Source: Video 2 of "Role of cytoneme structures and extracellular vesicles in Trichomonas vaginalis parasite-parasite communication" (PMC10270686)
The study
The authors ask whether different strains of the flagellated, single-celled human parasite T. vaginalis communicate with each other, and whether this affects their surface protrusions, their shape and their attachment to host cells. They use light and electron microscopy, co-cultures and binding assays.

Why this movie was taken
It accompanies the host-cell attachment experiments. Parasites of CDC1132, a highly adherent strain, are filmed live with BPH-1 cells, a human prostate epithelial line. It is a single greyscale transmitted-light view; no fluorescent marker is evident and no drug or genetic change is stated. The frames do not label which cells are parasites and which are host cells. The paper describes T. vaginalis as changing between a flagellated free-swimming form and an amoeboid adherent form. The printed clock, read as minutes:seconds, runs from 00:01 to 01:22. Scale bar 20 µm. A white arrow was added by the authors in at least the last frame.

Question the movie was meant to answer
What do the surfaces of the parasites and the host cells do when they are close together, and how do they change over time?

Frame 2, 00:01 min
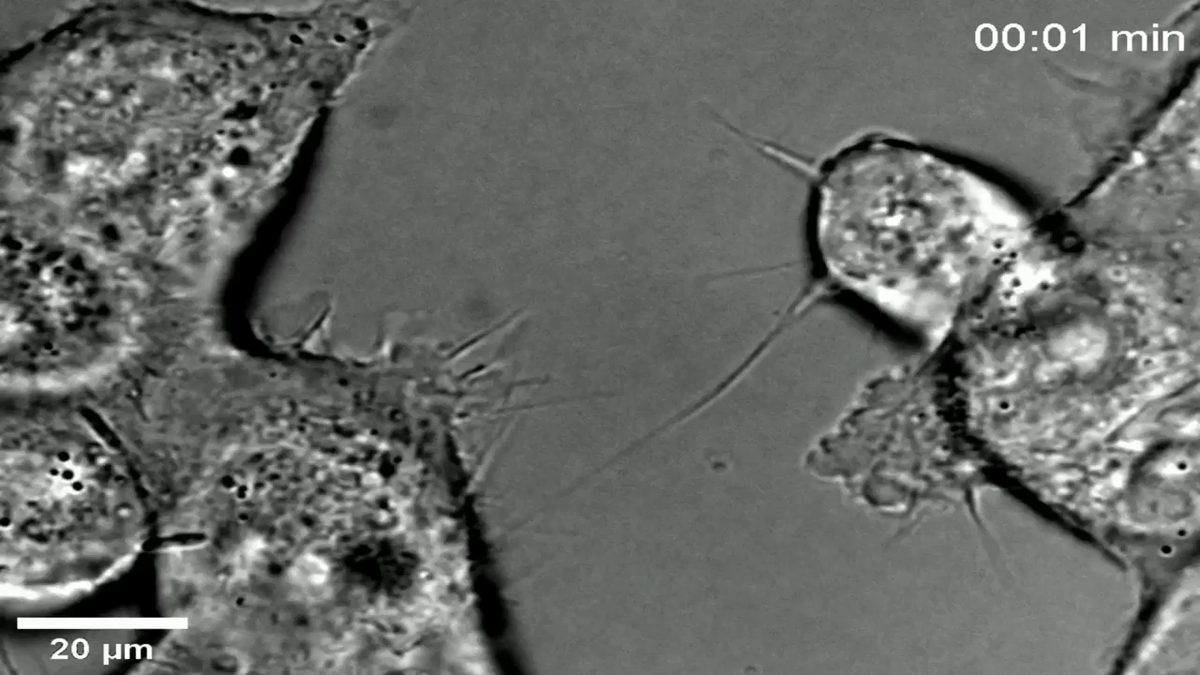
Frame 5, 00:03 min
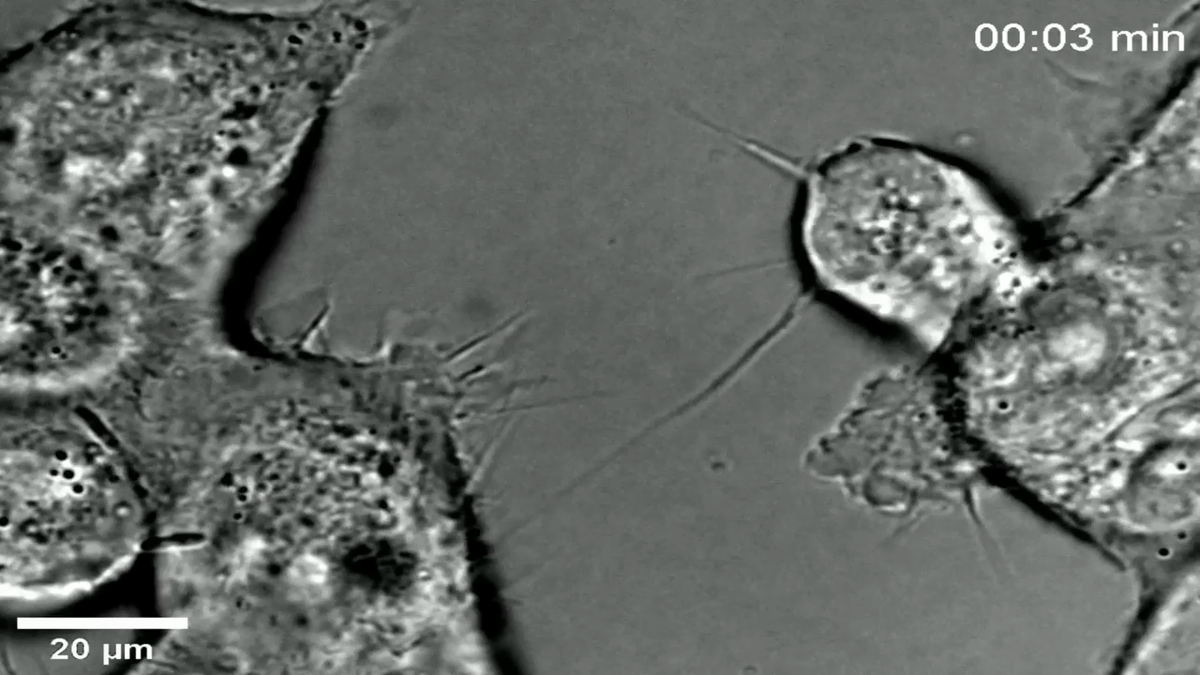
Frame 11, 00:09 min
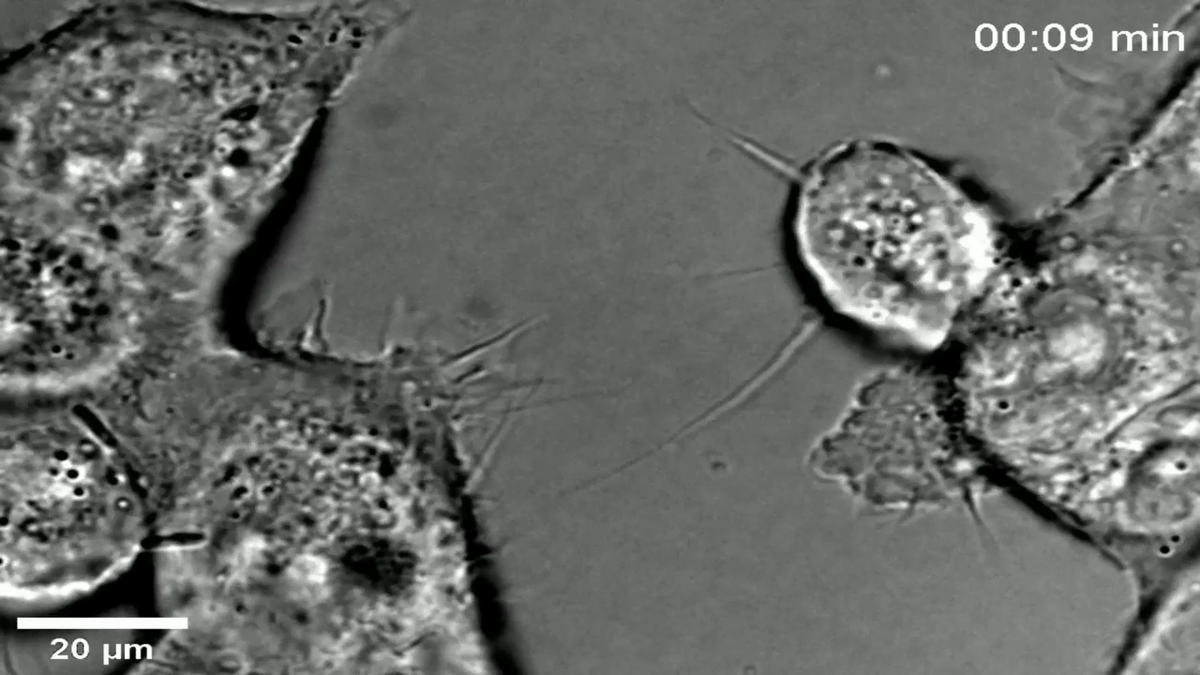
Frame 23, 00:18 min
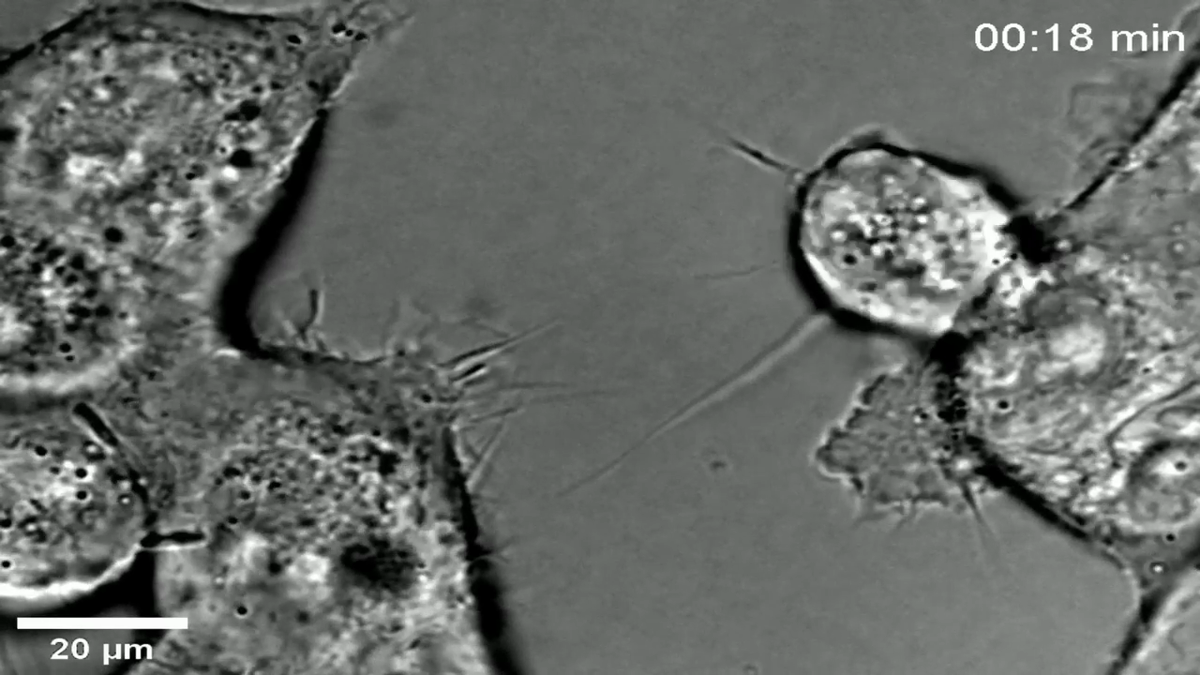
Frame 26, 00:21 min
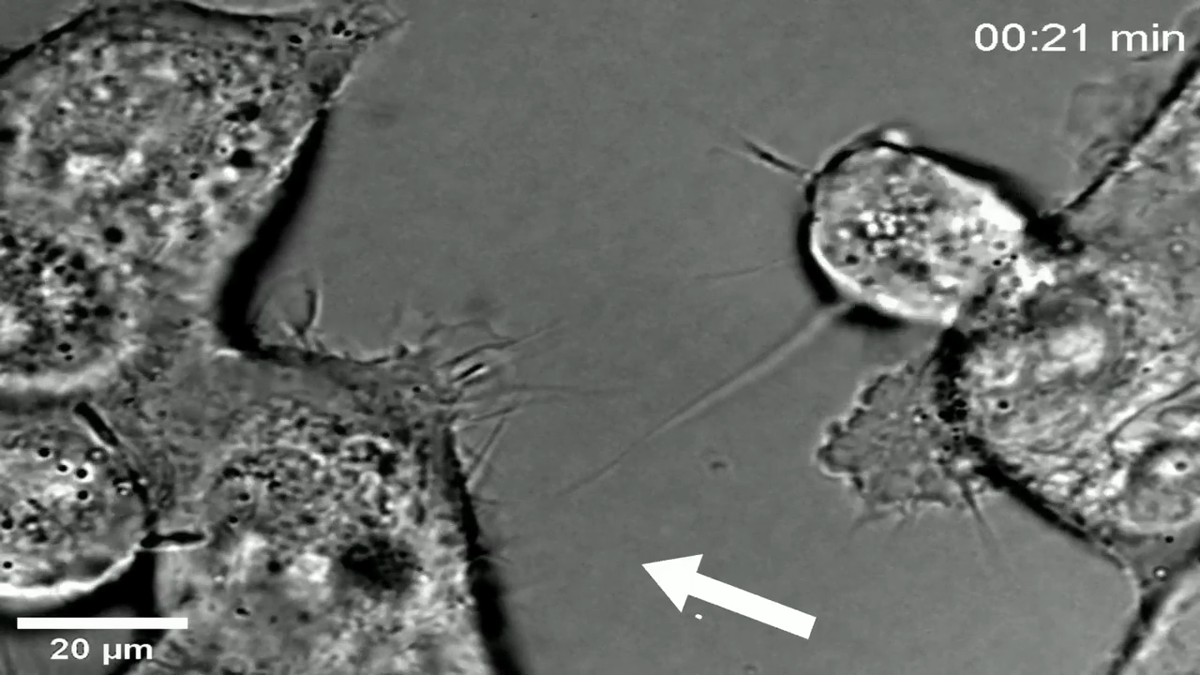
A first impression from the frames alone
The compact cell also looks like a rounding host cell with retraction fibres and blebs, challenging its identity as parasite. It is over 20 µm across by the scale bar, has several thin processes radiating from it, two of which keep their distal courses while the body moves, raises small bulges, and ends rounded on a stalk. It is established that rounding or detaching epithelial cells show radial retraction fibres and blebs, and trichomonads are usually smaller. Against this, moving filaments appear at 00:39-00:42 and the study's other parasites look similarly large. If it is a host cell, the captured process is host to host and the main reading of the movie changes.

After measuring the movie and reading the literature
Is the filmed parasite really a host cell?
In one movie said to show a parasite touching human prostate cells with a long thread, the single thread-bearing cell is large and shows no beating flagella on its free side, so the film alone does not prove whether it is a parasite or a rounding human cell.

Nothing in the available material labels the species of this cell, so the decisive test cannot be run. What follows concerns 1 cell in 1 movie.

Trichomonas vaginalis is a flagellate, and the authors present this compact cell as a parasite touching a prostate epithelial cell with a cytoneme. The first reader asked whether it could be a rounding host cell.

The description mostly stands. The cell is about 22 um wide and at least 28 um tall by the printed bar, has three thin processes, transient bulges and, late on, a tapered pole. One part fails: the processes do not keep their courses. The middle of the long one swings by 3-5 um while a debris particle barely moves, and the upper-left one shifts too. That counts against taut retraction fibres. Its tip could not be followed, so anchoring is untested.

The most useful test was for flagella. At a similar frame interval, 2 of 2 parasites in Video 1 give strong motion outside the cell at the flagellar end, up to 28 times background; the compact cell's free margin is at background apart from its processes. The host-facing side cannot be read. The internal filaments there are real but slow: successive frames correlate at 0.96-0.97, against about 0.3 in the Video 1 flagella zone. They do not beat; a rod such as an axostyle, a quiet membrane or a fold all remain possible.

Size leans to host but is not decisive. Both movies look stretched, and Video 1's bar makes a flagellum about 44 um long, so it is probably wrong, and similar-looking parasites there are no safe defence. One apparent host nucleus in Video 2 measures a plausible 12-17 um, suggesting its bar is roughly right.

Other evidence favours the parasite. The margin moves at up to 1.8 um/s and back, no large nucleus is seen (by eye), and rounded, axostyle-anchored, pulsing parasites with protrusions are published (PMC9810166). Detaching HeLa cells with retraction fibres round over about 15 minutes (PMC10165398), while T. vaginalis also makes host cells round over hours.

The paper gives no caveat in the passages read and no live-imaging method for Video 2. Figure 6C independently shows cytonemes on flagellated parasites touching host cells, so the general claim does not rest on this film.

I give parasite about 50%, host cell about 45%. The movie alone does not establish a parasite-to-host thread. A nuclear stain, or CMAC-labelled parasites as in the authors' own attachment assay, would decide it.

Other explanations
1. BPH-1 cell rounding or poorly attached, about 45%. For: about 22 x 28 um; what looks like a neighbouring host nucleus is about 12 x 13-17 um (1 nucleus, hand-measured), so the bar looks roughly right; straight tapering processes and bulges; no free flagella; retraction fibres on detaching cells are established. Against: no visible nucleus, fast recovering rocking, authors' label, and processes that swing 3-5 um midshaft, unlike taut anchored fibres.
2. Parasite with flagella hidden on the host-facing side; part of the 50%. Untestable here: that sector is raised 16-21x but contact motion alone could do this.
3. Scale error; modifies the size argument. In V1 an unmistakable parasite measures about 27 x 23-30 um and a flagellum about 44 um by the bar, two or more times what is expected, so that bar is probably wrong. 'Other parasites look equally large' is then no safe defence, but an error in Video 2 cannot be excluded either; the host nucleus argues against a twofold one.
4. Another cell type, about 5%.

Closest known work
Nearest for the parasite reading: PMC9810166 (opened, passages): adherent T. vaginalis TH17 on vaginal epithelial cells; rounded form anchored by axostyle with membrane protrusions to neighbours, bulging and shrinking. Same: rounded anchored shape, protrusions, pulsing. Differs: strain, host, and a Hoechst-labelled parasite in one real-time example.
Nearest for the host reading: PMC10165398 (opened, passages): HeLa cells leave retraction fibres as they round; tips slip in enzymatic detachment but stay in mitosis. Same: rounded cell with radial fibres. Differs: no parasite, about 15 min.
PMC10270686 (opened): source; same movie, authors call it a parasite.
PMC4406492 (opened, passages): T. vaginalis makes cervical epithelial cells round and shrink over hours. Differs: cervical cells; no thread contact in passages read.
PMC10270684 (opened, passages): eLife commentary; no identity challenge found.
PMC10434240 (opened, passages): live amoeboid trophozoites on host cells; comparison only.
Left as new: only the doubt about the identity of the 1 cell in this published movie; no new biology.

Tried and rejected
Automatic outline segmentation merged cell and background and was discarded; sizes come from rim positions. Argmax process tracking jumped between ridges, replaced by path tracking, which still failed at 200 px; no tip-anchoring claim is made. A plotting call failed and was rerun. The crest as a beating undulating membrane: rejected as beating because its shape persists; a quiet membrane, rod or fold remain. Oscillation: autocorrelation had only a weak bump (0.14) near 30 s, not used. Size as decisive: rejected because of stretch and doubtful V1 calibration. A search for rounded-cell oscillations gave no direct match.

